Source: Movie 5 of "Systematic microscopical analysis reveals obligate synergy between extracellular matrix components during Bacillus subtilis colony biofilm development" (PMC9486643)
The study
The authors use time-lapse confocal imaging to follow colony biofilms of strain NCIB 3610 and mutants lacking extracellular matrix genes, from deposition of founding cells onwards. This strain lacks tapA and tasA, which encode the matrix fibre protein TasA and TapA, a secreted protein that may anchor it to cells.

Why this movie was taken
It belongs to the set covering about the first 10 h after 1 µl of culture was spotted and dried on MSgg agar at 30 °C. Drying leaves a 'coffee ring' of densely deposited cells around the inoculated patch. About 20% of founding cells constitutively express GFP (shown in grey); the other 80% are unlabelled, to give contrast. Single panel, 10x objective, 10 min intervals; the clock runs from 0h:30m to 10h:20m. Scale bar 100 µm.

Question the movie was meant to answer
How do founding cells lacking tapA and tasA behave on the agar surface during the first hours, and where in the field does any change occur?

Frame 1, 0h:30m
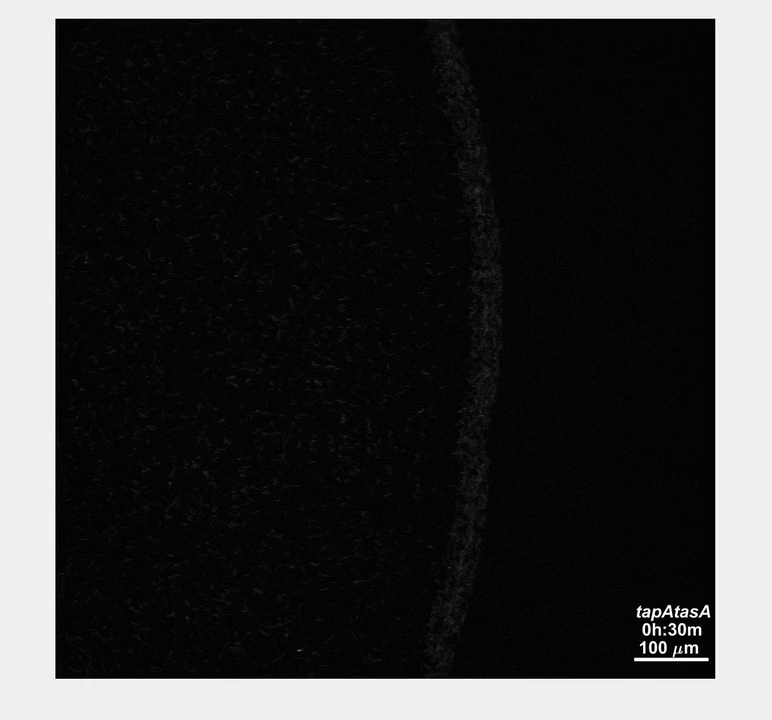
Founding cells of *B. subtilis* have just been stranded on MSgg agar, and the question is what they do before a mature biofilm exists. In the wild type, growing cells often stay joined end to end as chains, and as SinR repression is relieved a subset secretes matrix: exopolysaccharide, TasA fibres with TapA, and the BslA surface coat. This strain cannot make TasA or TapA but should still have the genes for exopolysaccharide and BslA, so the movie tests whether early growth, chaining and spreading need the fibres.

At 0h:30m the population carries the imprint of drying rather than of growth. Evaporative flow has packed cells into a coffee ring roughly 40 µm wide, where individual cells can hardly be told apart, while the interior holds scattered, separate short rods or short chains lying in mixed directions. The agar beyond the ring shows no labelled cells, so nothing has visibly moved outward. Only about one founder in five makes GFP, so the true density is about fivefold higher and the dark gaps inside the patch are not necessarily empty. The uneven start matters: interior cells have free agar to grow into, whereas ring cells are already crowded and probably will compete sooner for space and nutrients.

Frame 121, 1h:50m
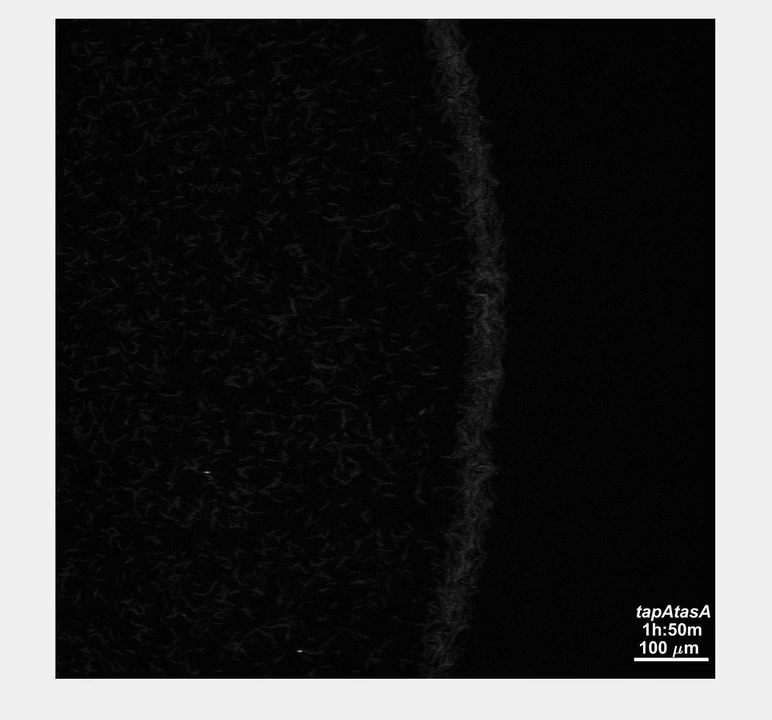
The founders have left any lag behind and are growing in place, and the daughters appear to stay joined. Interior rods lengthen gradually, to roughly twice their earlier length in many cases, and several now curve, while their overall scatter is largely kept. That pattern fits elongation and division without separation rather than swimming or new cells arriving. Septa are not resolved here, so chains cannot be told from undivided filaments, but chains are likely: in the wild type, SinR–SlrR represses the autolysins that split daughters and the flagellin gene, a switch that does not need TasA fibres.

In the coffee ring, the same growth turns a grainy deposit into a mesh of wavy strands. Crowded neighbours and friction with the agar probably resist elongation, so chains bend and buckle. Short strands now roughen both margins, yet the outer edge has advanced by only about 10 µm or less. Loss of TapA and TasA therefore does not prevent early elongation, and net colony expansion has scarcely begun.

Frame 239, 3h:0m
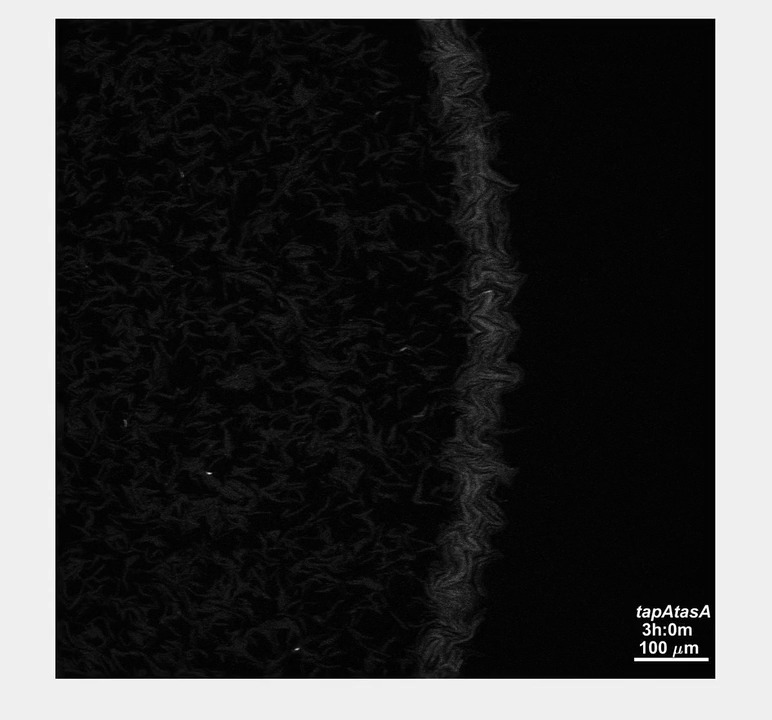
The ring cells are now growing faster than their packed band can lengthen, so chains buckle together. Between 1h:50m and 3h:0m the fine mesh gradually coarsens into aligned bundles thrown into zigzag folds and hairpins. Because the chains stay joined, each new cell adds length along the strand; neighbours and agar friction probably resist that push until the bundle bends sideways. Labelled and unlabelled strands lie side by side without mixing, as expected if daughters stay beside their kin.

Folding also drives the first clear expansion: the ring widens from about 50 to 70–80 µm, mostly outward by some 15–25 µm, led by hairpin loops and a few pointed bundles. These stay attached, so pushing by growth explains the advance better than swimming.

Interior chains lengthen, curve and form small parallel clusters, but free agar still absorbs their growth. Bundling and buckling therefore do not need TasA fibres; chain linkage and crowding may suffice, perhaps helped by exopolysaccharide.

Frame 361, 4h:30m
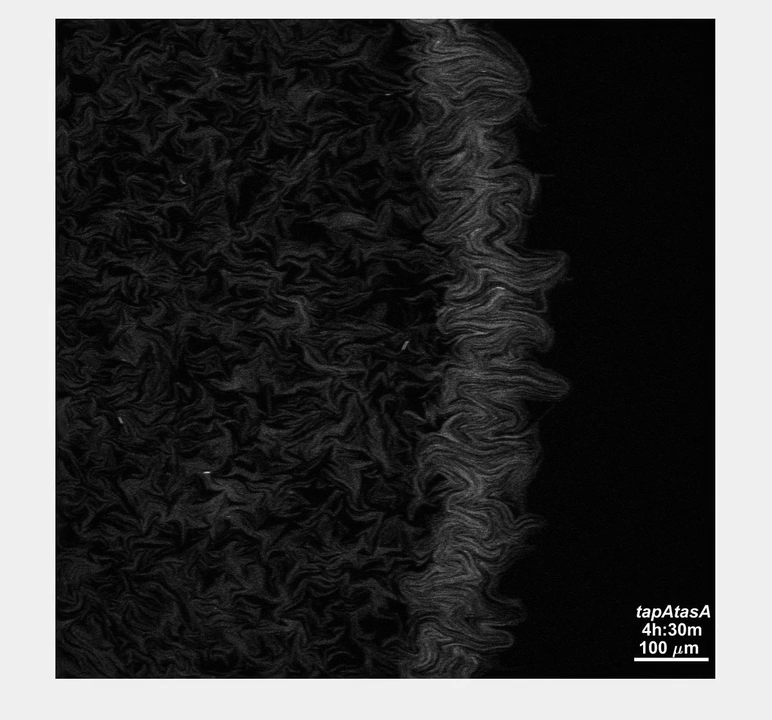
The ring's chains are now turning continued growth into expansion by enlarging folds they already had. Hairpins present at 3h lengthen steadily into rounded lobes, with strands running out to the rim and doubling back. The band roughly doubles in width, to about 135 µm. Its front mostly advances 30–55 µm, up to about 65 µm at leading lobes, clearly faster than before, while the inner margin creeps about 20 µm inward. A bright cell within the band shifts only about 15 µm as nearby lobe tips move several times farther, as expected if growth along the whole strand adds up at its loop. Detached cells are not visible ahead, so pushing remains the better explanation than swimming.

Interior chains now meet: they thicken into curved, folded bundles and close many gaps, so crowding has probably begun to buckle them too. A few interior rods stay short and nearly fixed, yet they have become several-fold brighter than they were in the first hour. They are thus unlikely to be dead; probably they divide slowly and keep making GFP that growth dilutes less. TasA and TapA are not needed for this folding or the faster advance, though this field alone cannot show their effect on rate.

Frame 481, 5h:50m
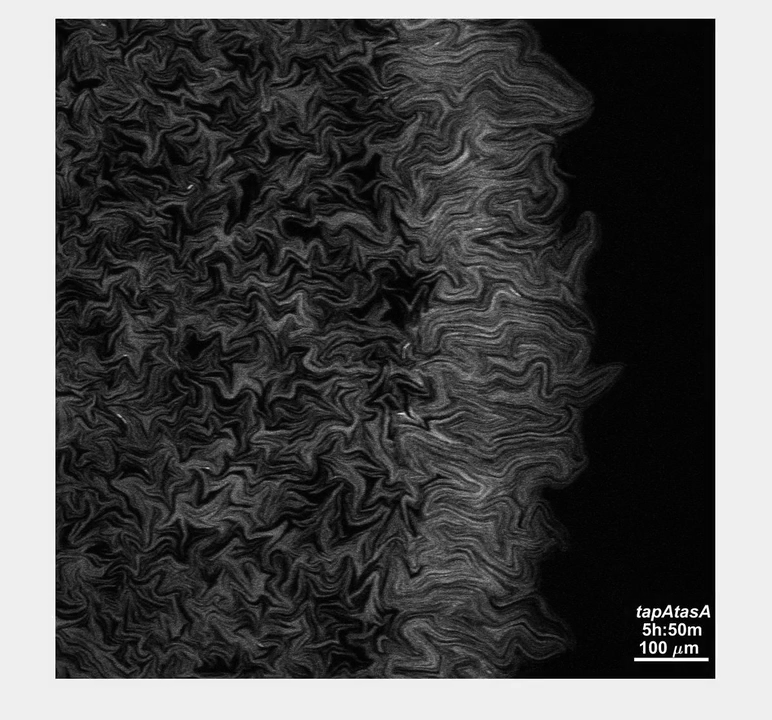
The ring's chains keep converting growth into expansion, but crowded lobes now deform one another. The band widens from about 135 to 225 µm. Its front mostly advances 40–60 µm, up to about 85 µm at leading lobes but nearer 30 µm in some recesses, so the typical rate rises from about 30 to 40 µm per hour. One lobe bends sideways along the margin; another sharpens into a spike while a deepening S-fold forms at its base. Its tip still advances, so the strand probably lengthens faster than friction and neighbours let it slide, and the excess buckles. Adjacent lobes fill the gaps between them, and no detached cells appear ahead.

Interior chains fold into tight zigzags and star-like, cusped bundles, yet several bright short rods shift only about 10 µm. Growth there is thus mostly taken up by local folding rather than outward flow. The signal rises across both regions, perhaps from denser or stacked chains, though GFP level or focus could contribute. The folds persist without TasA and TapA, so chain linkage remains a sufficient explanation.

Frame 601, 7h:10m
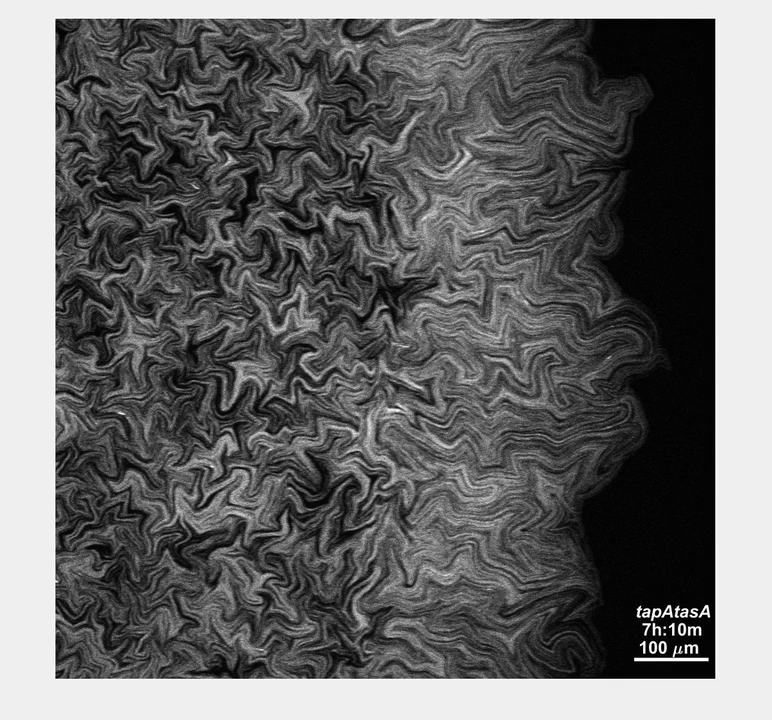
The ring's chains push the colony outward a little faster than before, at about 45–50 µm per hour. The band widens to about 300 µm and most of its front gains 30–90 µm. Outward movement is greatest at the rim and fades with depth until it nearly vanishes about 120–150 µm behind. Chains throughout this outer zone therefore seem to lengthen and push those ahead, while deeper growth no longer reaches the edge. Interior GFP takes roughly 75–80 minutes to double, yet the front rate rises only slightly, as expected if much new length goes into folds or stacked layers.

A bright cell within a lobe moves outward only about 30 µm while the rim ahead gains roughly 85 µm, showing that strand is being added or fed in between them. This lobe overtakes the neighbouring spike and curls around its flank; the spike thus becomes a small point on its rim. Leading at the edge is therefore temporary.

Interior bundles thicken, fold more sharply and narrow the remaining gaps, while their pattern stays almost fixed. The signal rises throughout, consistent with denser or overlapping chains. Without TasA and TapA, the chains still remain cohesive and bundled.

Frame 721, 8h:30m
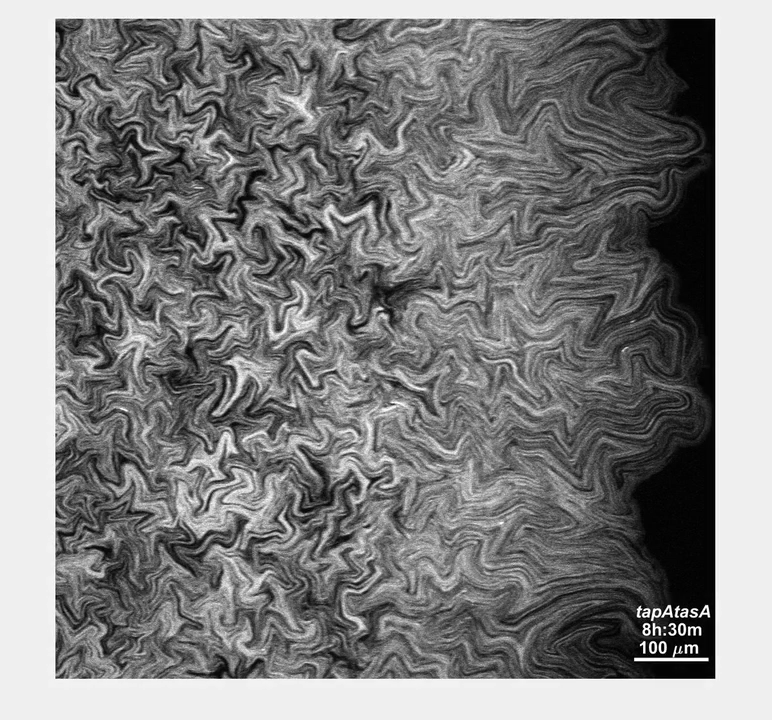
The ring's chains keep speeding up the advance gently, to about 55–60 µm per hour, and the push still comes from an outer zone that has itself widened. The front gains about 45–95 µm, unevenly, and the leading lobes reach the limit of the field. A bright chevron of chains deep in the ring stays almost fixed, while a bright cell nearer the edge shifts only 20–25 µm as the rim ahead moves about 60 µm. Outward movement now fades out some 180–200 µm behind the rim, so more chains probably contribute to the push. Chains farther in are probably confined, and nutrient limitation could also contribute.

Within one lobe, smooth nested arches become angular and cusped, as expected when confined strands still lengthen and buckle again. Neighbouring lobes meet and largely close the notch between them, and the spike left on a flank is absorbed into the rim.

Interior folds sharpen in place and their gaps narrow. The signal there still rises but more slowly than before, consistent with slowing growth or with stacking that is not fully recorded, since height is not measured. Strands stay bundled without TapA and TasA, and no detached cells are visible ahead.

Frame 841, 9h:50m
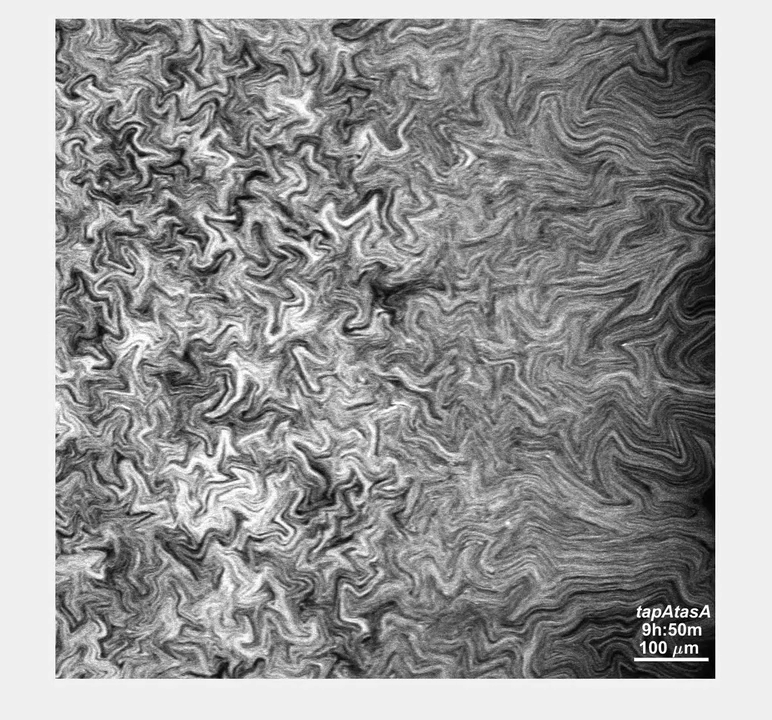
The ring's chains are still pushing the colony outward, but most of the front has now left the field, so its rate can no longer be followed in full. The last visible recesses fill by roughly 90 µm. Before they reach the field edge they advance at nearly 70 µm per hour, faster than the front did earlier, although lagging recesses may not represent the whole edge. Where chains enter one of them, arched strands straighten into a nearly parallel bundle pointing outward, probably drawn and aligned as they spread into free agar. Neighbouring lobes meet along narrow seams with their strands still distinct.

Behind the rim, strands keep lengthening against resistance, so one lobe's rounded arches sharpen into star-like cusps while bright cells at its base shift only about 10–25 µm. This supports expansion driven from an outer zone.

The interior fold pattern and the deep-ring chevron stay almost fixed. GFP signal still rises there, though slowly, with folds blurring in places, probably from growth into overlapping layers. No loss of chain cohesion is visible without TapA and TasA.

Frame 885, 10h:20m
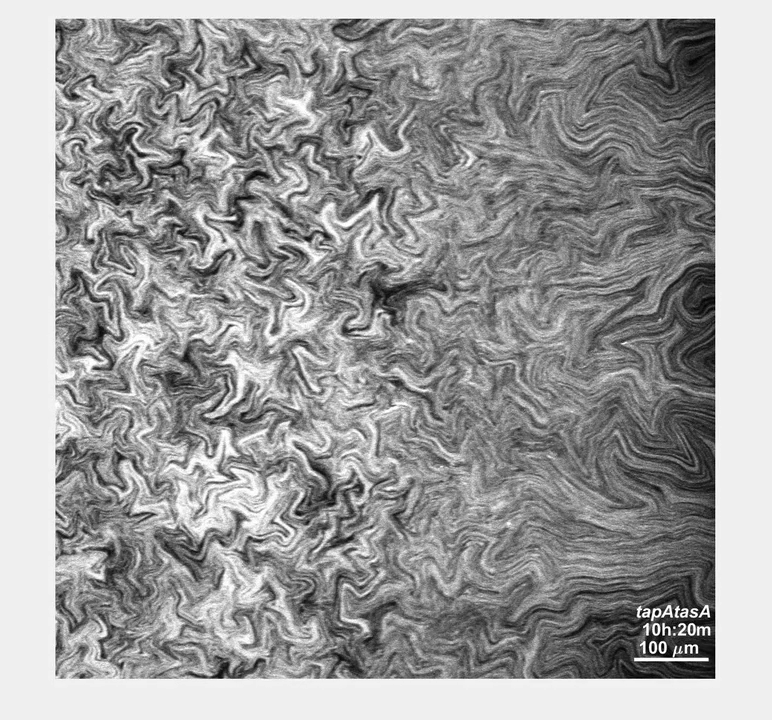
The ring's chains are still growing and pushing outward, but only the zone behind the departed rim still rearranges clearly. Strands fill the last dark gaps at the edge of the field, so the front can no longer be measured. Just behind it, one lobe's arches curl into a tighter whorl-like loop beside its neighbour, and another's rounded hairpin advances about 15 µm and sharpens into a narrow point. A bright cell nearby moves only about 10 µm and one farther back hardly at all, as expected if strands still lengthen but are increasingly confined and buckle.

The interior folds and deep-ring chevron keep their positions, probably because crowded chains are locked together; any continued growth there may go into overlapping layers, though height is not measured.

Over ten hours, cells without TapA and TasA have grown as cohesive, chain-like strands, folded locally inside the patch and expanded mainly from the coffee ring. The fibres are therefore dispensable for this early pattern, but without wild type here, an effect on rate or later architecture remains open.

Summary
Founders lacking TapA and TasA grow as cohesive strands, probably chains of unseparated daughters, and turn cell growth into folding and colony expansion. At 0h:30m, drying has left scattered rods inside a dense ring about 40 µm wide. By 1h:50m the founders elongate in place with little change in scatter. By 3h:0m crowded ring strands bundle and buckle, because neighbours and agar friction probably resist their lengthening. Their hairpins become lobes by 4h:30m, and the band reaches about 225 µm by 5h:50m and 300 µm by 7h:10m. The typical front rate rises gently, from about 30 µm per hour before 4h:30m to 55–60 µm per hour by 8h:30m, unevenly, as lobes bend, overtake and meet, until the front leaves the field near 10h. Interior strands meet from about 4h:30m, fold into cusped bundles and close most gaps. By 8h:30m–10h:20m interior and deep-ring folds hold position while GFP signal rises more slowly, whereas strands behind the rim still rearrange.

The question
Founders without tapA and tasA elongate, stay joined in strands, bundle and buckle across the whole patch, but net outward expansion comes from the coffee ring. Elongation is clear by 1h:50m, ring folding and first advance by 3h:0m, lobed expansion at 4h:30m–8h:30m, and interior folding in place at 5h:50m–10h:20m. No detached cells are visible ahead of the front, which favours growth-driven pushing over swimming. A wild-type field filmed the same way passes through the same stages, so the fibres are dispensable for this pattern. Its front typically advances about 80 µm between 4h:30m and 5h:50m, against about 55 µm here, although interior GFP rises at a similar pace. One field of each strain cannot settle whether losing the fibres slows expansion. Septa, height and the late front are not resolved.

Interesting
1. The front speeds up only gently although GFP doubles roughly hourly in the middle hours. Outward movement fades to nothing about 100 µm behind the rim at 4h:30m and nearly 200 µm by about 8h, so a widening outer zone probably drives expansion, limited by friction or nutrients. Moderate confidence; test by tracking photoconverted stripes, imaging a growth reporter, and varying agar stiffness and nutrients.

2. The interior begins dimmer than the ring, but by 10h:20m many of its fixed folds outshine the expanding zone, as they also do in the wild-type field. Confined strands may be stacking upward, without needing the fibres. Moderate to low confidence, since GFP level or focus could contribute; test with z-stacks and a second constitutive reporter or membrane dye.

3. A few interior rods brighten several-fold by about 3h:0m while staying short and nearly fixed, then some lengthen slowly into the surrounding strands. They may be slowly dividing cells that keep making GFP with less dilution; they are unlikely to be dead. Low confidence on cause; test with higher magnification, a division marker and viability dye.

4. Fingers at this front bend and S-fold, and its edge is more ragged than in the wild-type field at the same times. In sliding colonies, loops lacking TasA are smaller and more folded, and TasA sits at pole-to-pole contacts, where it may alter bundle stiffness (PMC4403855). Low confidence, because a single-mutant tasA field was not similarly ragged; test with replicate fields and complementation.

